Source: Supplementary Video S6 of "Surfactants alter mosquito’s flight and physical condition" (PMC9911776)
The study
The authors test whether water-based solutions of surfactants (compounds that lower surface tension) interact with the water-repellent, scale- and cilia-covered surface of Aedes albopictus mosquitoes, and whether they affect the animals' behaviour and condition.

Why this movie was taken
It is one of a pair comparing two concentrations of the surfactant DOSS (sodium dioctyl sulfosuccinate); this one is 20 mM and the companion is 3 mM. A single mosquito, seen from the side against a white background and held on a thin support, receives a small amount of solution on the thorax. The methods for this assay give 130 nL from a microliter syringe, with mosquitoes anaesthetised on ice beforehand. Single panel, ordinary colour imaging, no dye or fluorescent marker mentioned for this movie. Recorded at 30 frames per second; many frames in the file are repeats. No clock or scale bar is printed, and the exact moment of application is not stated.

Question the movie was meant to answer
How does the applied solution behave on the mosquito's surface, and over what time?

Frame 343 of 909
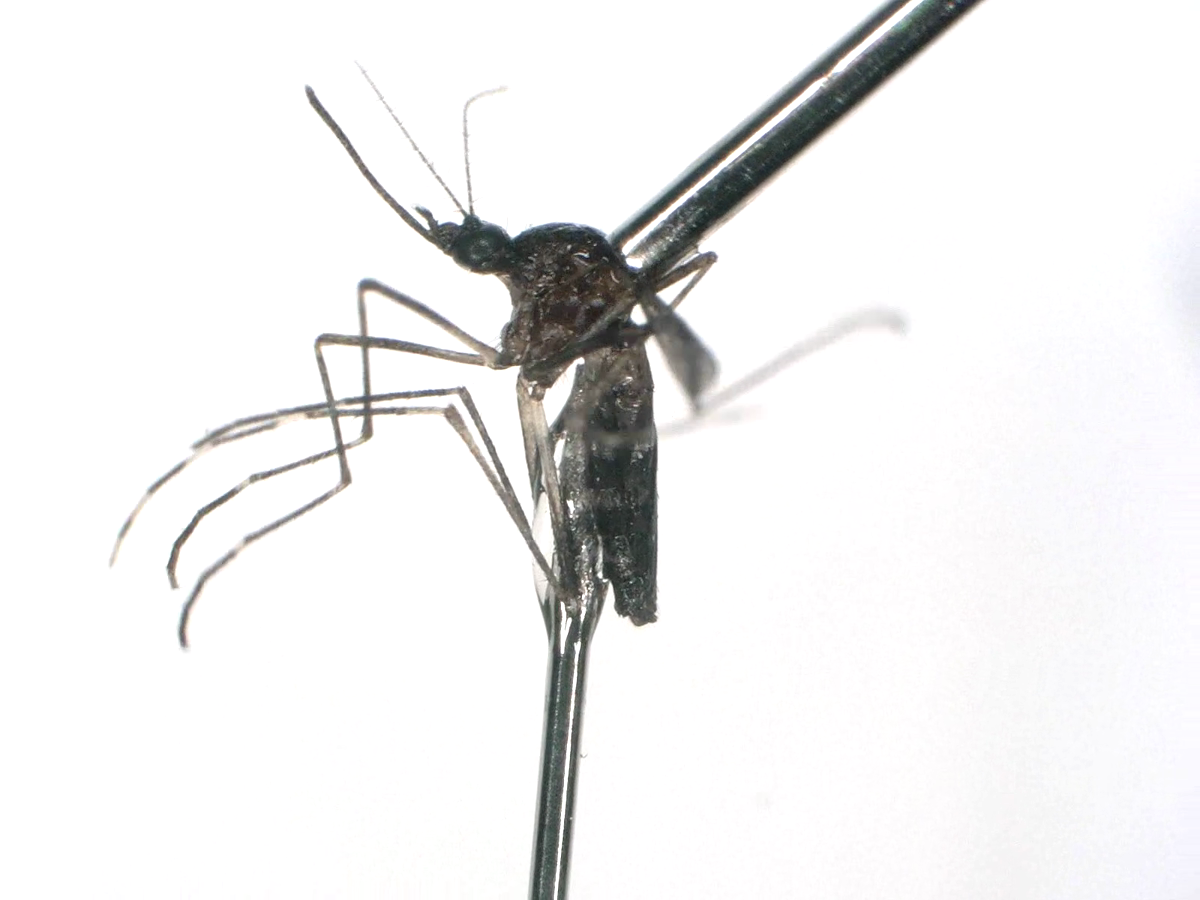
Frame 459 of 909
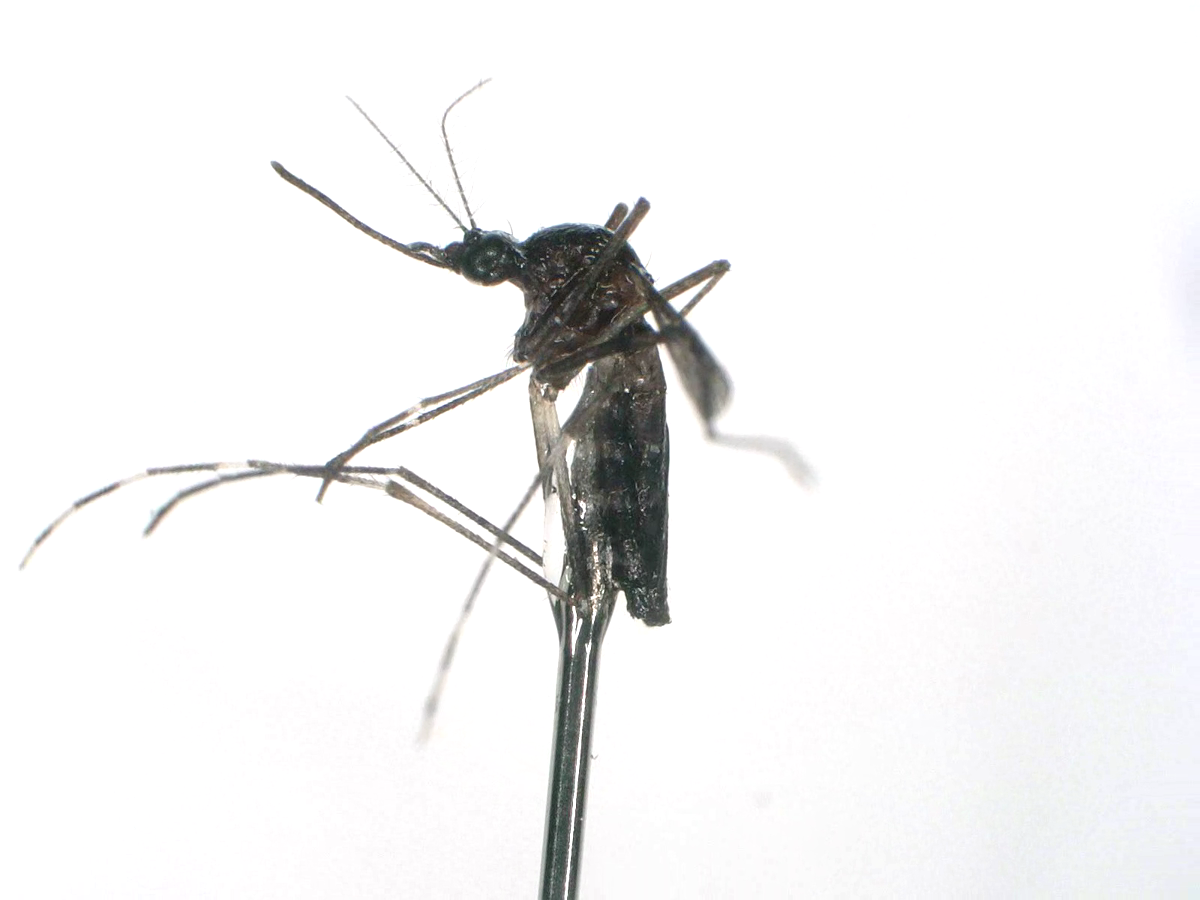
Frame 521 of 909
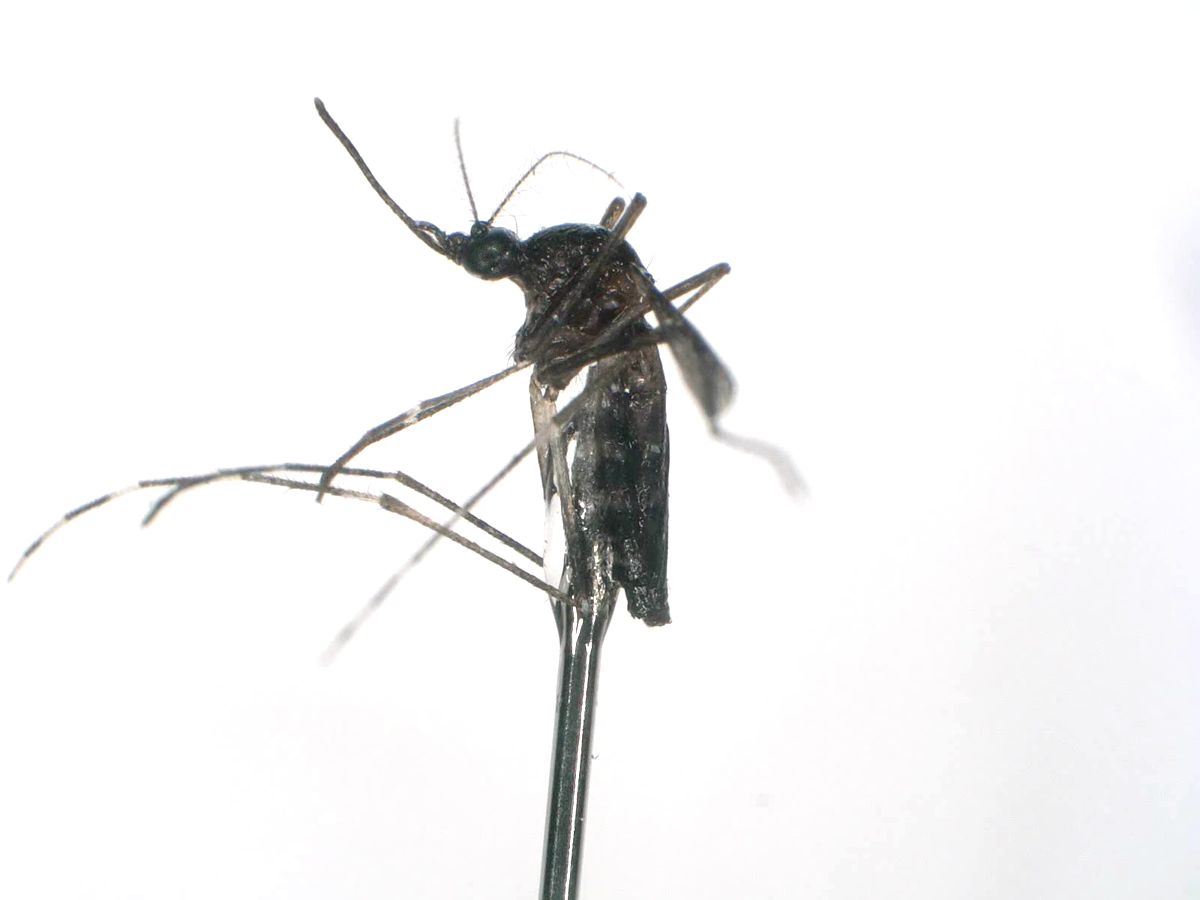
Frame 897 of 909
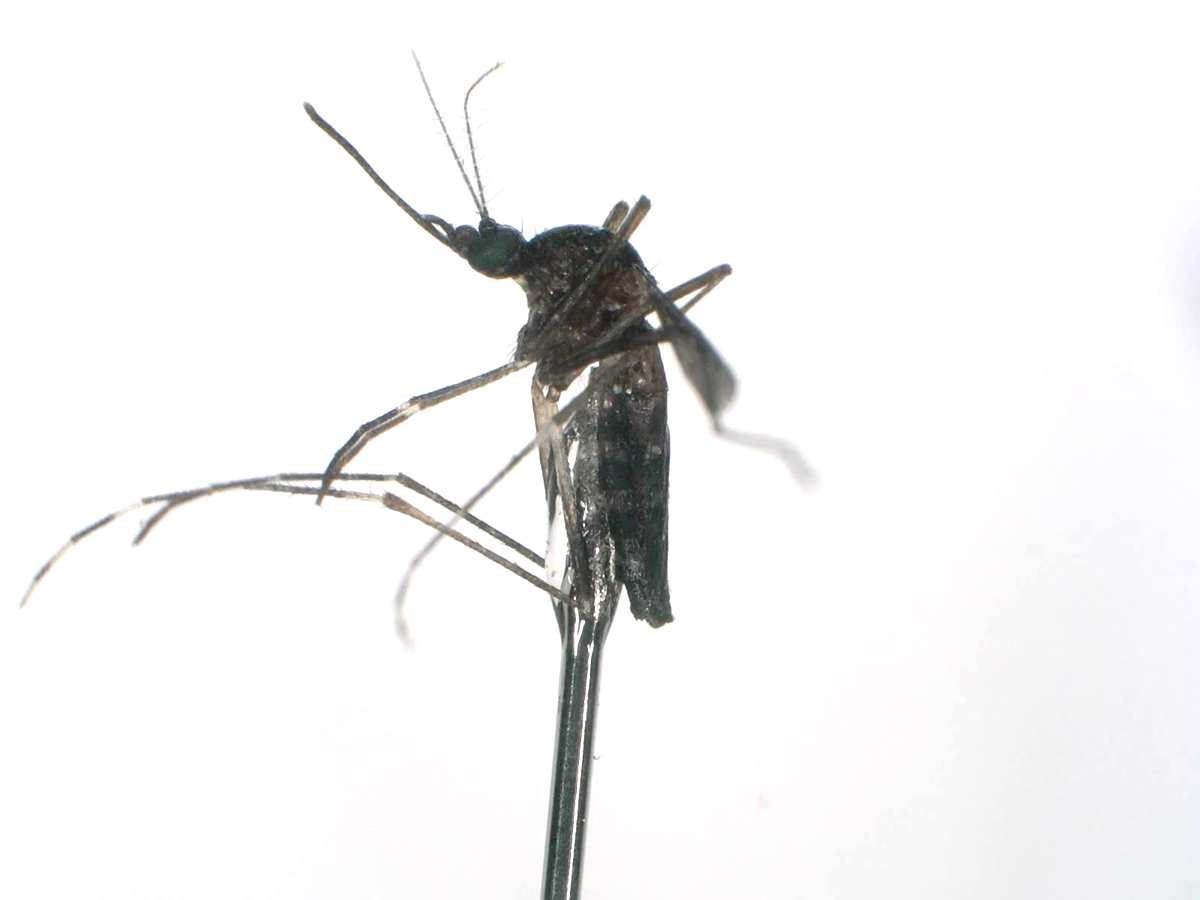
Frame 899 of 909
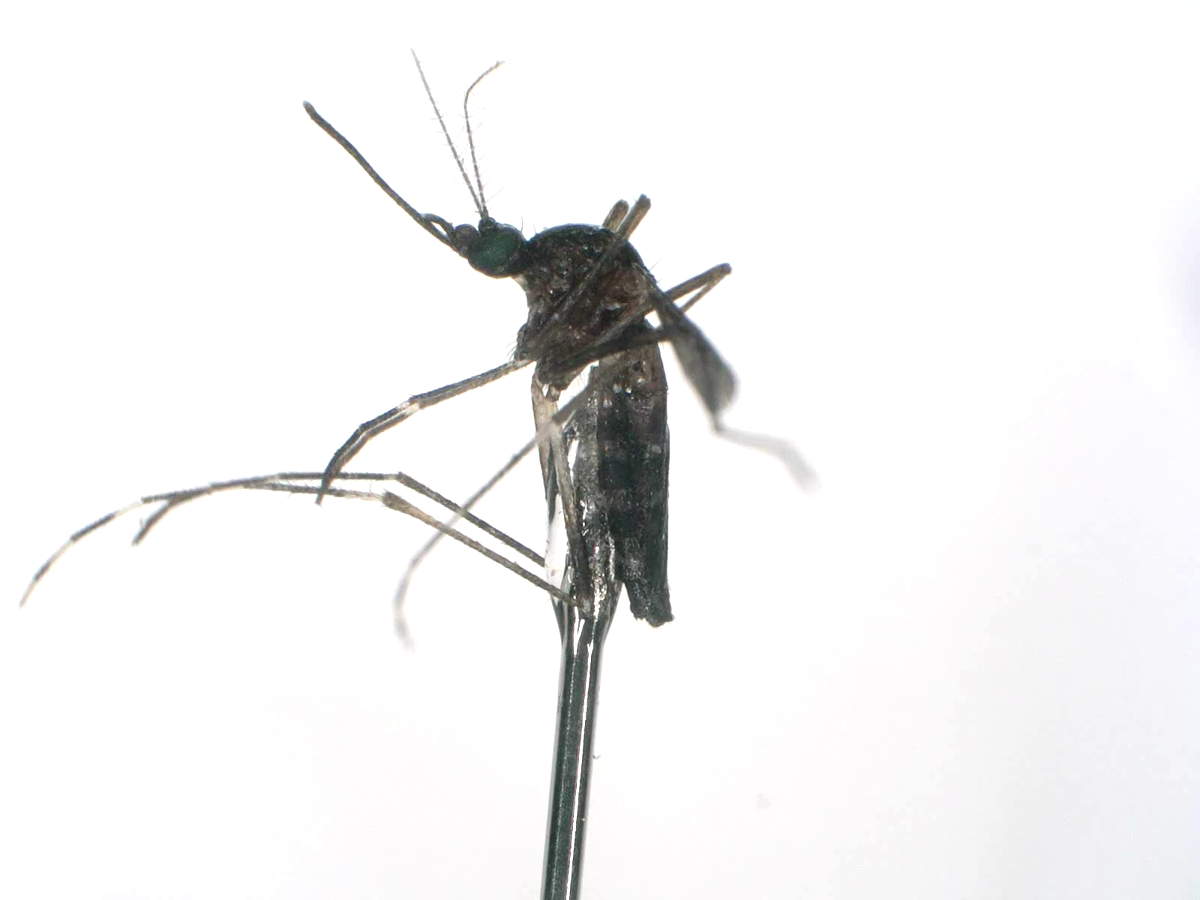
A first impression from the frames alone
Vigorous kicking gives way to about 15 s of nearly fixed leg posture. Seen: legs kick repeatedly until the needle leaves near 13.9 s. From frame 437 the main joints stay almost fixed, with only one lower leg shifting slowly. Inference: loss of touch may suffice, but the timing also allows fatigue, wet legs stuck together, or early knockdown from liquid at the spiracles. My earlier comparison with the companion movie noted intermittent leg sweeping without a needle there, but each is one animal. No touch is given after the stillness begins, so responsiveness is unknown.

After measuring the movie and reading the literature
Kicking mosquito goes still when needle leaves
One mosquito wetted with strong surfactant kicks only while the needle is at its body, returns to its earlier level of leg movement soon after the needle leaves, and then becomes stiller than it was at the start, but the film cannot show whether the liquid caused any of this.

The tests that would decide the cause are missing: no later touch, no dry needle, no water, one animal per dose. What follows is description plus a favoured reading.

The stillness is real. With the needle at the thorax the legs move in 133 of 136 frame steps; from frame 485 to the end they do so in 0 of 212. The needle is gone by frame 425 and the main posture is set between 437 and 441; the tracked upper knee and femur tip then stay within about 2 binned pixels. Antennae and proboscis move to the end, and distal leg parts drift, so the animal is alive and not fully immobile. Frames are not repeats.

The first report left out what comes before. For 139 frames the proximal joints were also fixed and the animal did not kick, even with the needle close by; the first kick follows contact. After withdrawal, leg motion in frames 437-485 is back at its pre-touch level (0.009-0.018 against 0.009-0.017). The 3 mM animal's leg motion also falls at withdrawal, from 101 of 113 active steps to 0 of 61. A touch response that ends with touch is therefore the simplest account of the main change.

Three measurements go against it as a full account. From frame 485 the legs are about 20 times quieter than before touch (0 of 212 against 9 of 70 active steps). The 3 mM animal becomes active again without a needle. And it kicked before its needle came into view, so touch is not the only trigger of kicking, and the two animals differed before dosing. Wet legs sticking, early knockdown or passive sway at the start could each explain the deeper quiet. Fatigue is weakly opposed: there is no significant decline during contact, though the last two bins are low.

The duration needs restating. The figure's 3 mM 'post 30 sec' panel matches, by eye, companion frames about 15 s of file time after withdrawal. If the label is right, the files play about twice real speed and the stillness lasts about 30 s.

The paper uses these movies for spreading only, prints the held posture without comment and scores behaviour at 60 min. Figs 1 and 2 do not show this assay. The nearest outside result is lice immobilised at once in silicone with small movements later. What is left as new is an early time course in one animal, of modest interest.

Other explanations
1. Wet legs stuck together or to the body, about 12%. For: legs end paired on one side, tarsal waving is lost. Against: legs moved freely until 421 although already wet; distal parts still shift.
2. Early knockdown from liquid in the spiracles, about 12%. For: the second quieting after 485; at 20 mM about 92% are knocked down or dead at 60 min and dye enters 9 of 10 bodies (read from the plot). Against: the first, larger drop follows withdrawal; antennae and proboscis move to the end; the paper cites about 10 min to death in flies with all spiracles blocked.
3. Fatigue, about 10%. For: the last two bins of contact (0.042, 0.048) are below most earlier ones. Against: no significant decline over contact (rho -0.10, p 0.23, steps not independent).
4. Passive sway before touch (vibration, air) making the start look more active, so that the later quiet is not behaviour, possible alongside any of the above. The support-region signal was higher before (2.0-2.4) than after (0.6), but a hanging leg crosses that box, so this is undecided.
5. Frozen or spliced video, under 2%.

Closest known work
PMC9911776 (source, opened): same movie and dose, dose-dependent knockdown/death at 60 min; wing arrest within about a second of 3 mM DOSS on a wing (Fig. 2b-c). Differs: no account of leg movement in the first minute.
PMC2652450 (opened, passages), nearest outside paper: lice in silicone are immobilised at once, with small limb and antennal movements later. Differs: lice, silicone, immersion, hours.
PMC7468126 (opened, passages): wetting liquids on Ae. albopictus tarsi trigger escape. Differs: escape, not stillness.
PMC4329818 (opened, passages): rhamnolipid surfactants kill adult Ae. aegypti; no early movement account in the passages read.
PMC9695151 (abstract only, not opened): oil and organosilicone kill weevils rapidly.
Left as new: only the early two-step time course of leg movement in one animal.

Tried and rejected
Frozen or repeated frames: rejected. Complete immobility: rejected. My first claim that stillness was simply the pre-touch state: narrowed, because legs fall below it after 485. My first whole-frame test of fatigue included the moving needle; repeated on legs only. Real-time playback at 30 fps conflicts with the figure's label. Mislocked joint templates: not used.

